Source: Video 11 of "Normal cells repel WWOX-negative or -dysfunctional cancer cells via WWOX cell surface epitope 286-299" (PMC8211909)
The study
The authors bring together cells that express functional WWOX and cells that lack it or carry a dysfunctional form, and use time-lapse microscopy to follow their migration, signalling and survival.

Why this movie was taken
It is one of a set of "sudden impact" tests, in which cells in suspension are dropped onto an attached monolayer. Here the monolayer is wild-type mouse embryonic fibroblasts (MEF), transiently overexpressing ECFP-IκBα, EGFP-ERK and DsRed-WWOX and cultured for 24 to 48 h. Wwox-knockout MEF were then added from suspension. A companion movie shows the FRET signal for binding among the three tagged proteins; this one is a single greyscale transmitted-light view, with no fluorescence shown. No label in the frames says which cells are wild type and which are knockout. The printed clock runs from about 0 to 470, apparently minutes (about 7.8 h). Scale bar 50 µm.

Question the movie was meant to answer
What happens to the shape, behaviour and survival of the cells after the knockout cells are added to the wild-type monolayer?

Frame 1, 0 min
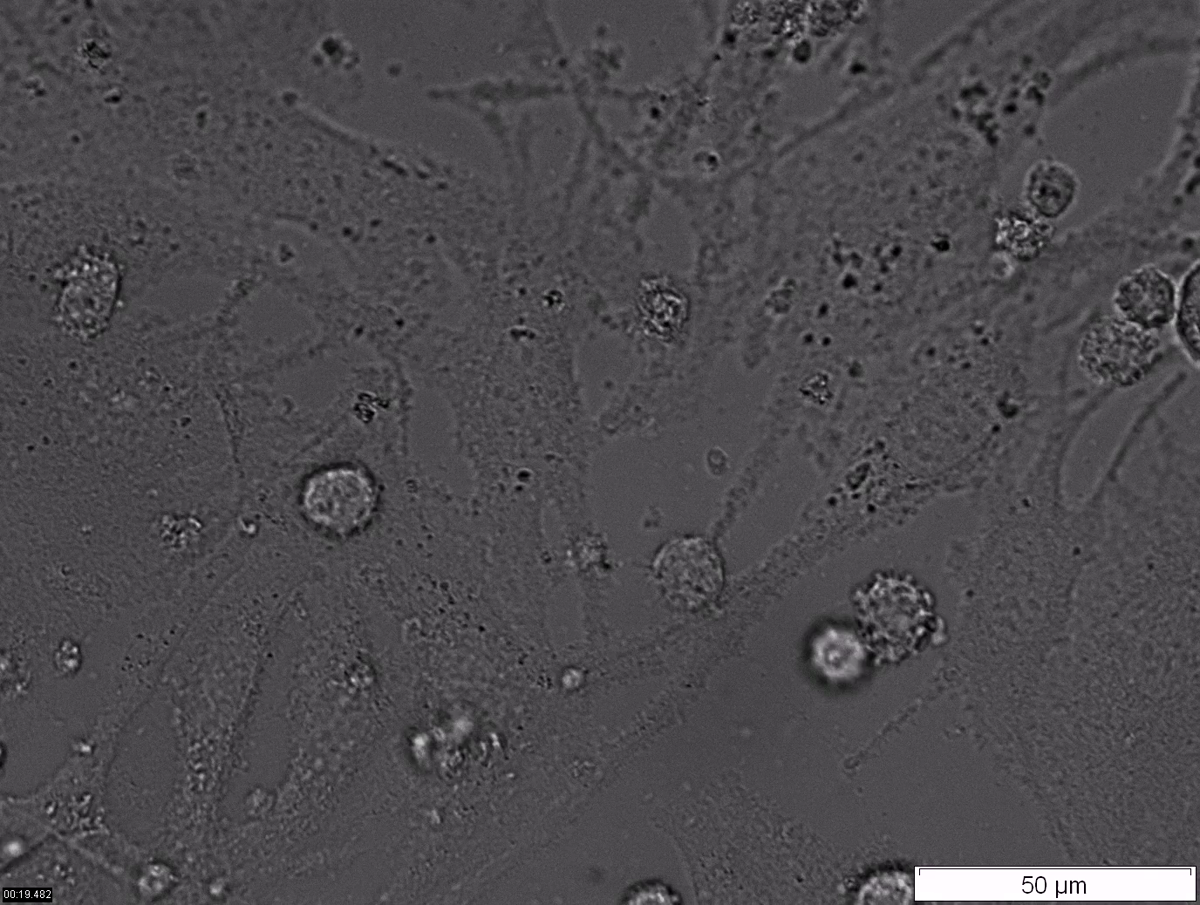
The system is a sheet of mouse embryonic fibroblasts receiving new neighbours from suspension. Attached fibroblasts hold themselves flat through integrin adhesions and actin-myosin tension, while a suspended cell is round until it adheres and spreads, usually over tens of minutes to hours. WWOX is an adaptor protein whose WW domains bind signalling partners. The wild-type monolayer overexpresses it with IκBα and ERK, so the test asks whether contact with Wwox-knockout cells changes the shape, movement or survival of either population. The printed clock advances 15 min with each new image and ends at 1470 min (24.5 h), so the notes use that clock; the shorter frame labels would make every process look about three times too fast.

At the start the monolayer is spread and attached but not fully confluent: very thin cells with long processes overlap, leaving bare substrate between them. Dark granules cluster in several cell bodies, possibly lysosomes or lipid droplets, or a sign of transfection stress.

Rounded cells, roughly 10–15 µm across, sit on or beside the sheet, singly and in small groups, and none has clearly spread. Many are probably newly added knockout cells, but rounded mitotic or detaching wild-type cells would look similar. Some have smooth outlines; another, touching a smaller bright cell, has a knobbly, blebbed surface. Blebbing can accompany detachment or early spreading as well as apoptosis, so this frame alone does not show death. Small granular clumps, probably cell fragments, suggest some damage preceded filming.

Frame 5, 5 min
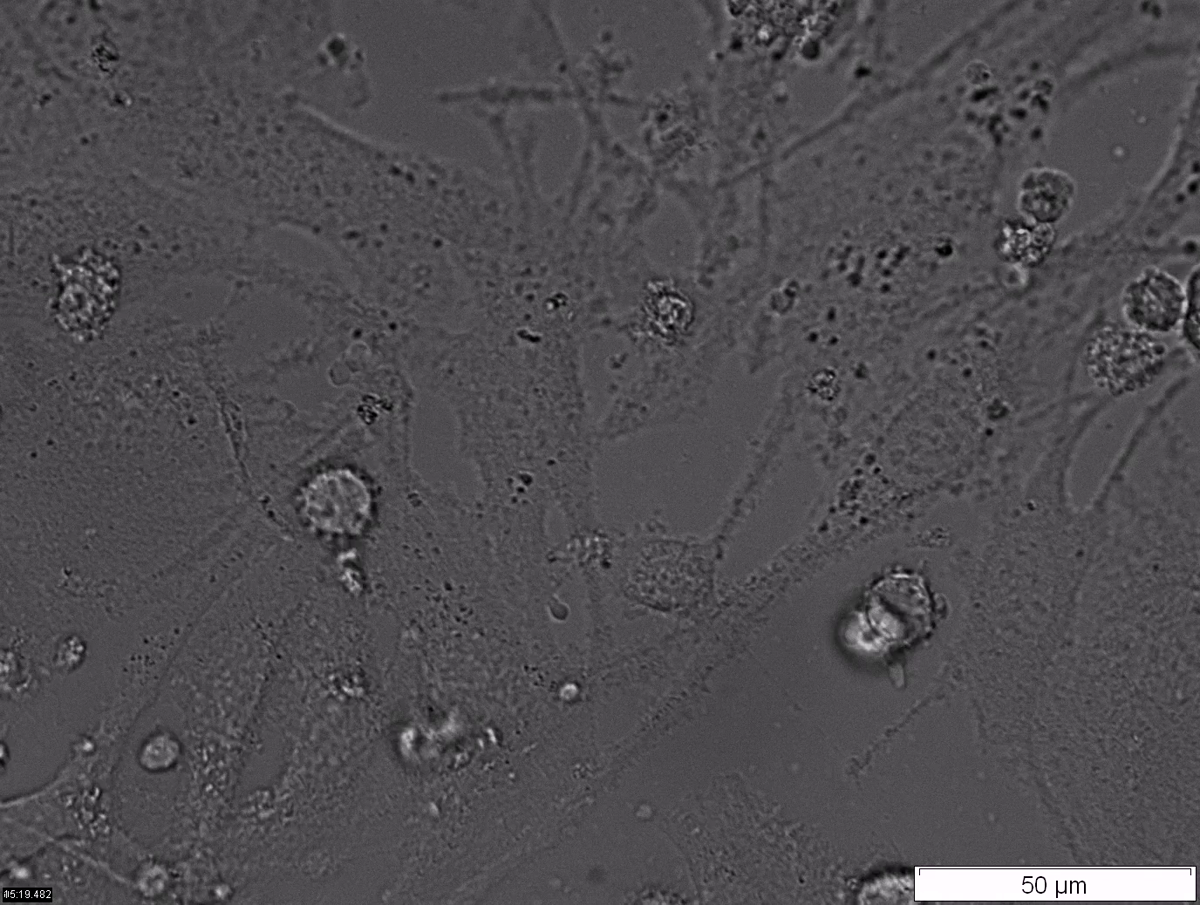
Some of the rounded cells are starting to engage with the substrate, while the monolayer barely responds. The clearest case is the smooth cell beside the central fibroblast process: within one 15-min interval on the printed clock it has lost its sharp round outline and become a flatter, wider granular patch. That suits early spreading, when integrin contacts form and actin pushes the edge outward, so it is probably an added knockout cell.

In the bare gap, the small bright cell now overlaps its formerly knobbly partner. The larger cell's outline is smoother, and a blunt projection extends from the pair. Blebs withdrawn as the cortex re-attaches to the membrane would explain the smoothing; the overlap could be adhesion or one cell lying on the other, and does not show engulfment. Other rounded cells stay unspread, and the one at the far left looks more knobbly.

The spread fibroblasts keep their outlines and processes, so there is no sign yet of retraction or death in the sheet.

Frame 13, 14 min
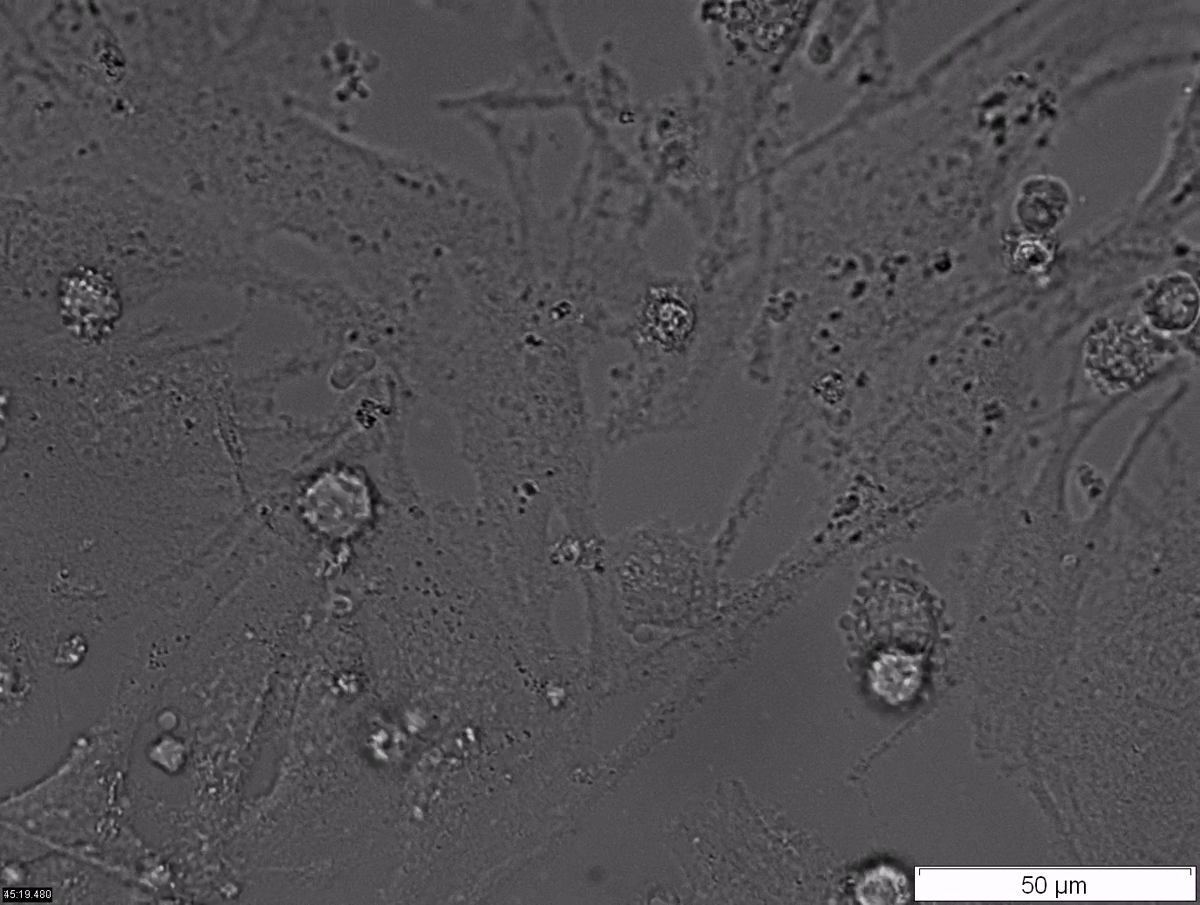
Blebbing now looks like part of attachment for the larger cell of the pair in the bare gap. As it flattens, small blebs reappear around its edge by 30 min on the printed clock, then form a broad fringe by 45 min, widening its footprint from about 14 to 19 µm. Weak links between membrane and actin cortex probably let pressure push out blebs, which can help a cell gain ground before a thin lamella forms. Early apoptosis can also bleb, but a dying cell would more often shrink than flatten. The smoothing seen at 15 min was therefore only a brief lull.

Its small bright partner moves off the top to sit against its side, still refractile and rounded, which argues against engulfment so far. The central patch stays flat and puts out one small bleb at its margin, consistent with continued attachment. The far-left knobbly cell has become slightly more compact, so the rounded cells are not all spreading alike. The monolayer keeps its processes, with no clear retraction from its new neighbours.

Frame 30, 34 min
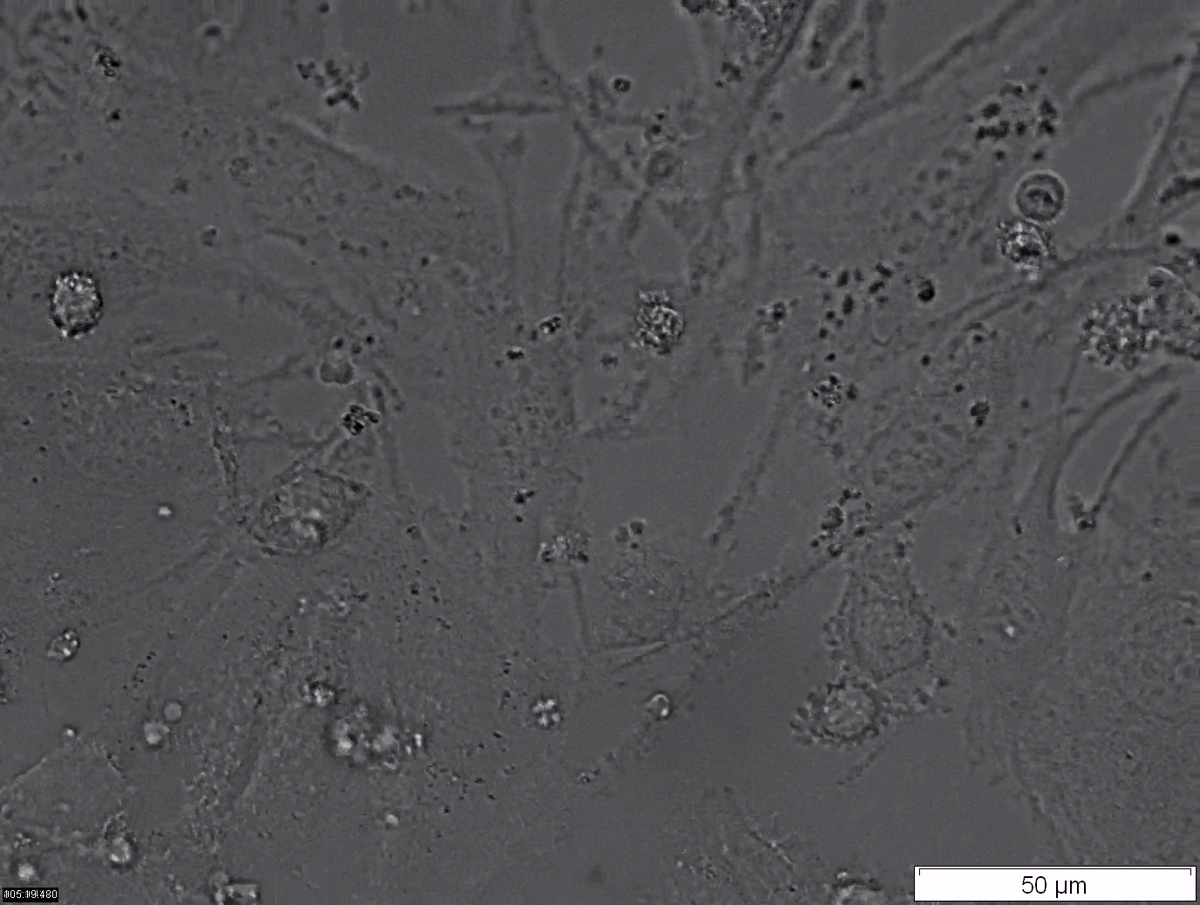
Attachment is now spreading through the rounded population, and blebbing precedes flattening again, which strengthens the attachment reading. By 105 min on the printed clock the larger cell of the pair in the gap flattens to about 20 by 25 µm, its nuclear region becoming visible as it thins. It extends a tapering protrusion to the neighbouring fibroblast process, probably actin-driven, though contact alone does not show recognition. A companion FRET recording of this field carries signal over this cell from about 60 min, as over the sheet beside it, so it may be a tagged wild-type cell that had rounded before filming and not an added knockout. Its small partner, without clear signal, separates by 75 min, smooth and still refractile, then between 75 and 90 min abruptly flattens and grows a bleb fringe, reaching about 16 µm across. That argues strongly against engulfment and makes death unlikely.

The rounded cell lying on the left part of the sheet loses its refractility more gradually and becomes angular, as adhesions begin pulling on its edge. The far-left knobbly cell and the small granular cell near the centre stay compact, so they may be damaged or simply slow. The fibroblasts keep their processes and tolerate these contacts, with no visible killing or repulsion yet.

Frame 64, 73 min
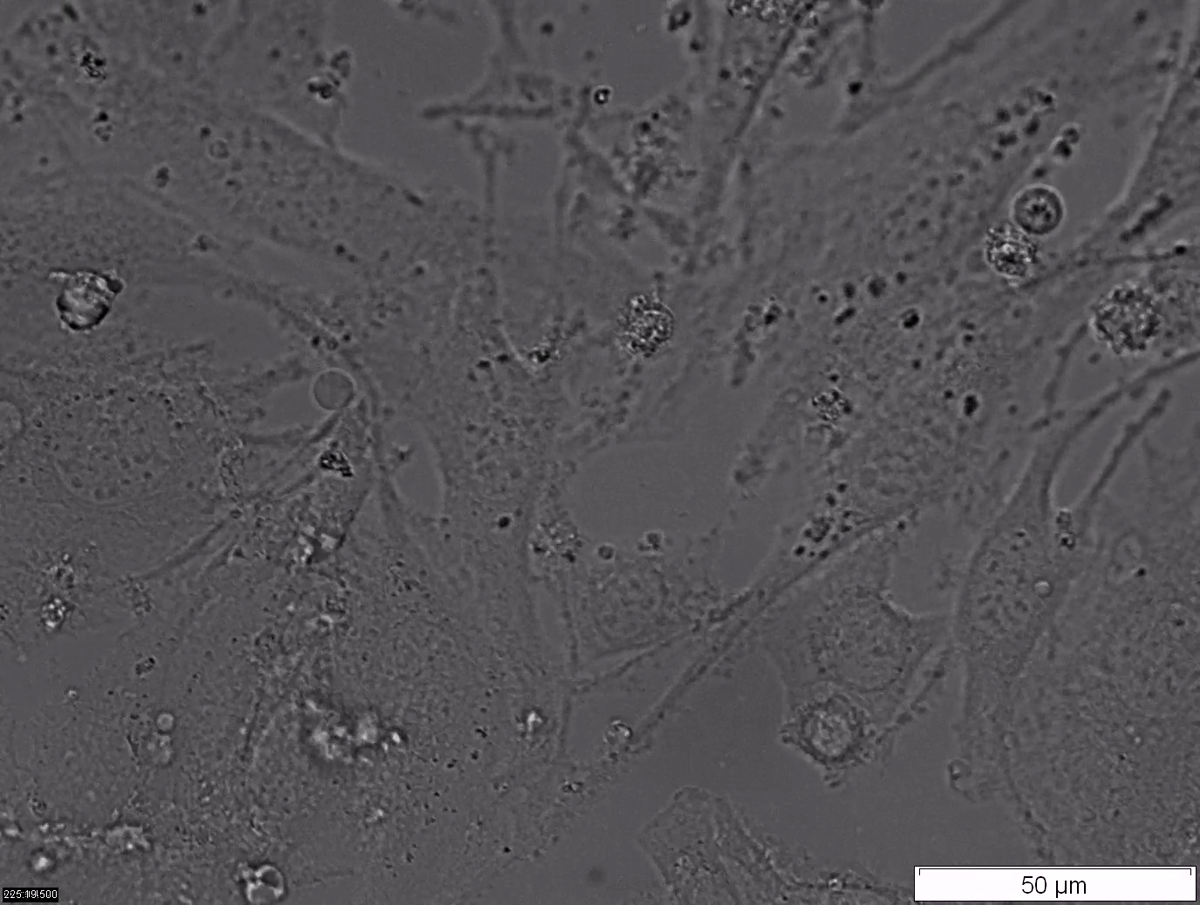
The rounded cells' fates are now diverging: some complete spreading while another contracts. In the bare gap, the larger cell of the pair loses its bleb fringe and, by 195–225 min on the printed clock, has concave edges pulled between pointed corners that reach the fibroblasts on either side. That suits a shift from pressure-driven blebs to adhesions loaded by actin-myosin tension. Its partner blebs strongly until about 195 min, then begins to smooth, lying against it. The angular cell on the left sheet flattens until its outline blends with its neighbours, leaving a refractile clump on top.

The granular cell at the far right does the opposite, shrinking from a patch about 20 µm wide to a 12 µm ball, mostly by 165 min. Apoptosis is possible, but slow or failed attachment would look similar. Beside a left fibroblast process, a clear blister swells to about 7 µm, then holds, probably membrane lifted off its cortex. The far-left knobbly cell loses most of its knobs by about 150 min and by 225 min is a smooth-edged ball with bright folds at one end; spreading and damage both remain possible. The sheet stays attached, without general retraction.

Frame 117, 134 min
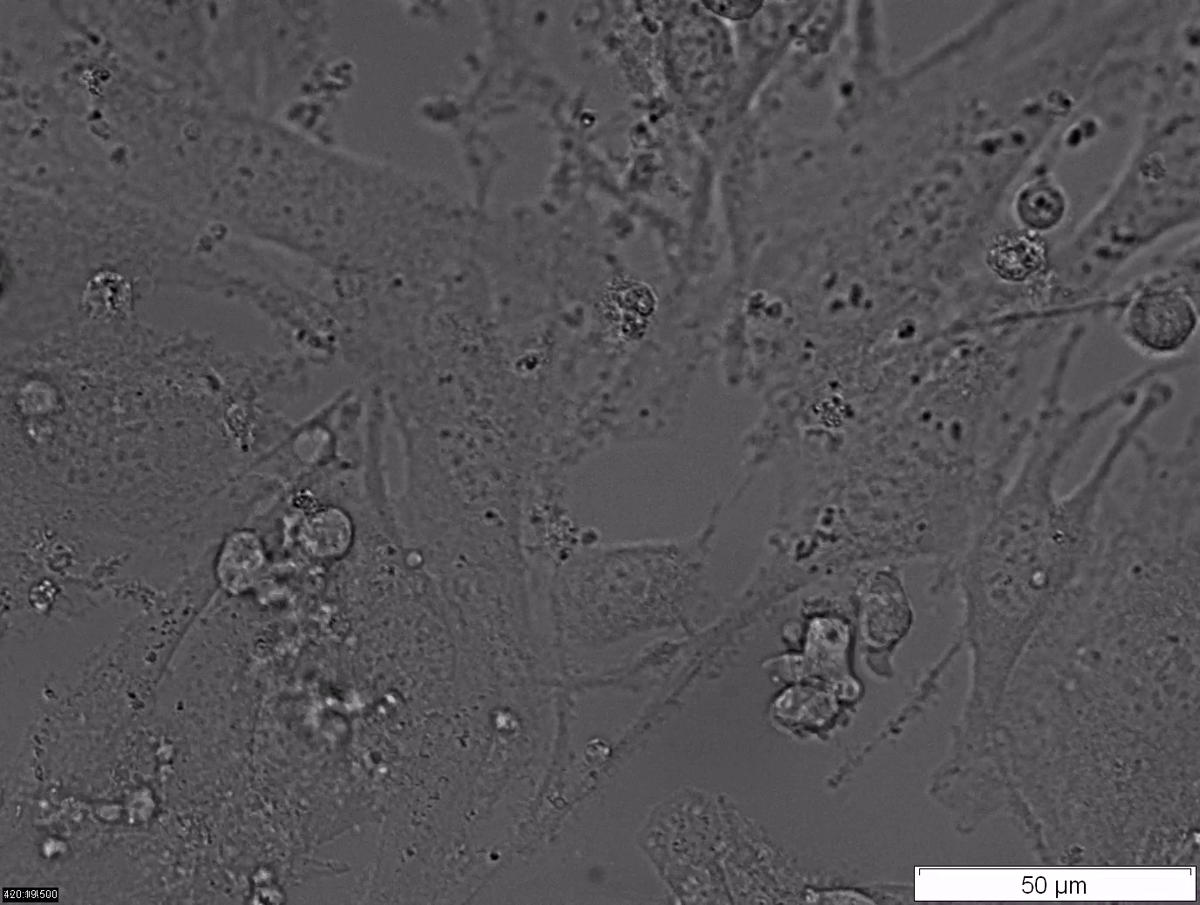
Cells now divide in two places while another fails, so the rounded cells do not share a single fate. On the left sheet, a flat cell gathers into a 15 µm sphere between 285 and 315 min on the printed clock, keeping thin retraction fibres. It stays round for about an hour, is cleaved by 390 min, and is two 10 µm cells at 420 min. That is mitosis; it arises where an earlier rounded cell had flattened, so the divider could be that cell or a resident beneath it.

The far-left knobbly cell balloons into a clear, smooth blister around a granular core, then collapses between 390 and 405 min to a small remnant. That indicates damage: its membrane probably ruptured after losing volume control.

In the bare gap, the pair holds its attachments until about 330 min and draws in by 345–375 min. The larger cell becomes a sphere about 16 µm across, separate from its 11 µm partner, and by 420 min is replaced by an oval body and a strongly blebbing, refractile lobe. Mitotic rounding followed by a blebbing division fits best; apoptotic fragmentation remains possible. At the far right, the granular ball smooths from about 345 min and widens to about 15 µm, which makes apoptosis less likely. Nearby fibroblasts remain attached.

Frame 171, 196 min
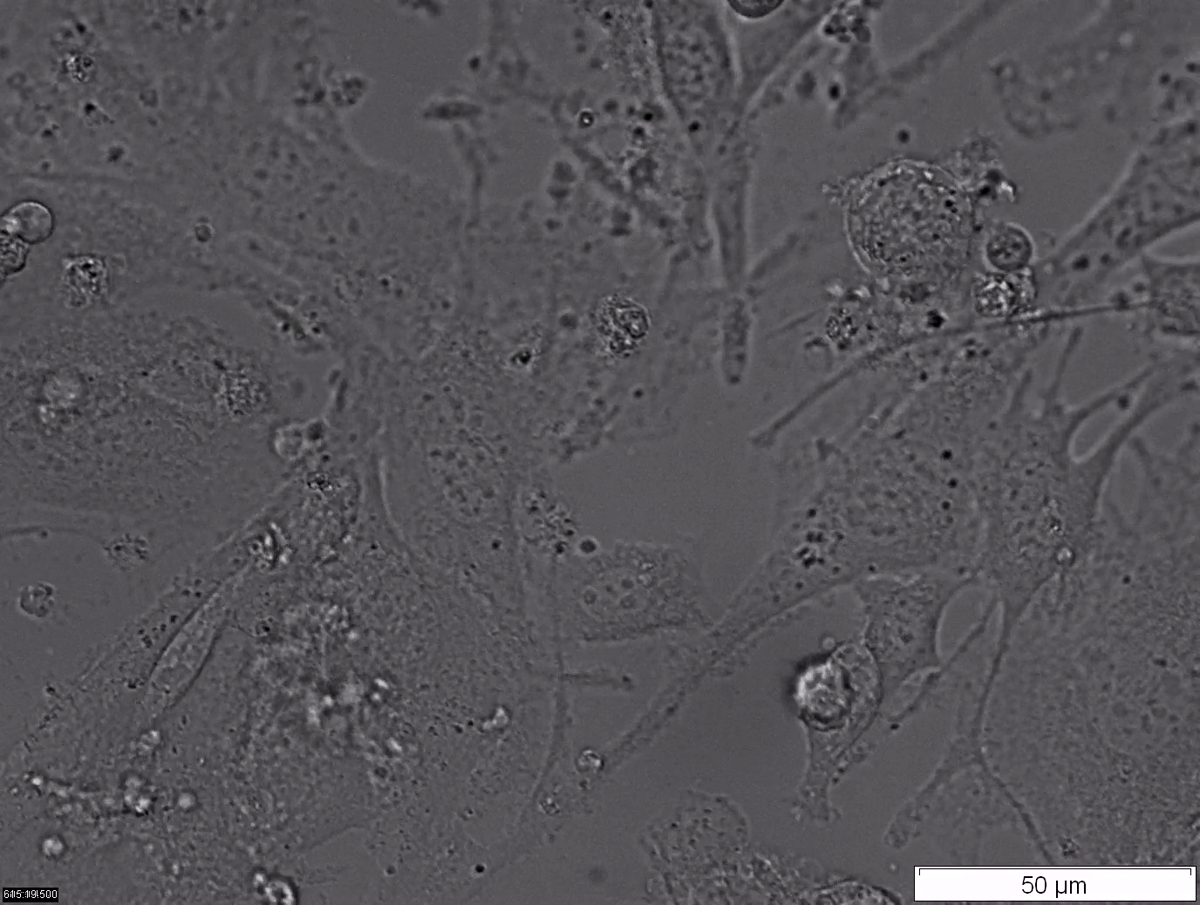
A broad, flat fibroblast at the upper right abruptly gives up its adhesions: it is still spread at 495 min on the printed clock and by 510–525 min its margins have retracted, baring substrate. It then holds until 615 min as a finely granular, smooth-edged body about 22 µm across with fragments and residual tethers beside it. The companion recording of this field shows FRET signal in this cell before and after rounding, so it is most likely a tagged wild-type resident. Mitotic rounding and the start of death would both look like this; the intact outline, held for over 90 min, does not show lysis. Two unspread cells lie beside it, but nothing shows that they caused the change, and its other neighbours stay attached.

The cells that contracted in the bare gap mostly recover, as expected of division and not of apoptosis. The oval body re-spreads from about 450 min, pulling corners toward adjacent fibroblasts, and one of the two lobes flattens by 495–510 min; the other stays a refractile ball. The left mitotic daughters flatten by about 495 min, completing a successful division. The far-right cell that had smoothed now flattens with straight, anchored edges by about 525 min, so it too survived. At the far-left edge a second granular body with a clear blister comes into view, probably another damaged cell.

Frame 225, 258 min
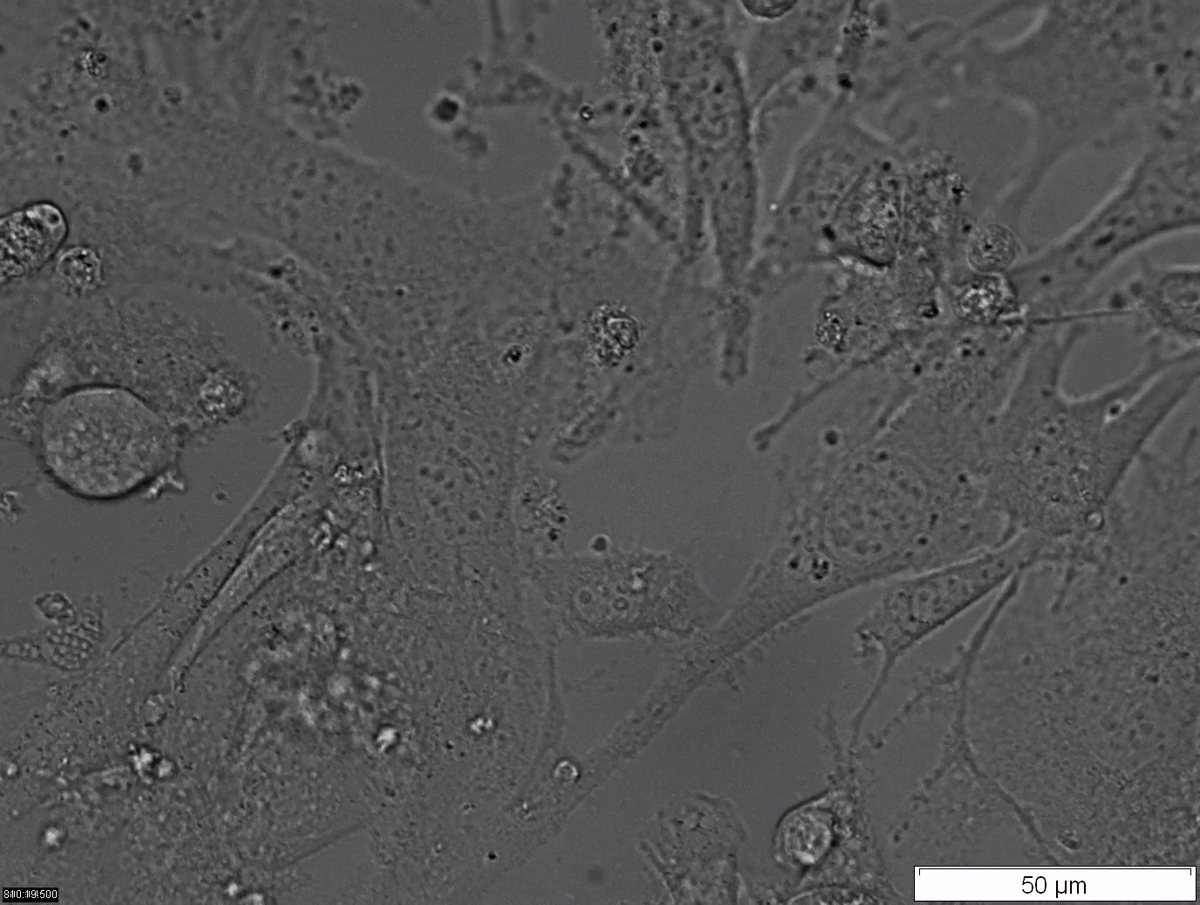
The sheet is remodelling by contraction, division and migration, and a second broad cell has rounded up. On the left sheet, a flat cell's lower margin draws inward by 765–780 min on the printed clock, and by 810 min a smooth, finely granular sphere about 23 µm across sits there over newly bared substrate. Rapid adhesion release could be mitotic rounding or the start of death; division or re-spreading would decide.

The rounded upper-right fibroblast breaks up after about two hours as one body: between 630 and 645 min it becomes a smooth oval beside a lobed, granular mass and one or two smaller bodies. By 810 min the oval is angular and duller and the rest has flattened, while the companion FRET signal persists over them. An irregular, blebbing division with early re-spreading fits this better than fragmentation, though chromosomes cannot be seen.

In the bare gap, the separated cells migrate apart. The refractile ball and its flat companion travel about 25 µm, mostly after 705 min, and the ball dulls by 750–780 min, probably as it attaches. The cell left behind becomes a spindle along the fibroblast process, trailing a thin tail, so traction-driven movement continues after the earlier contraction.

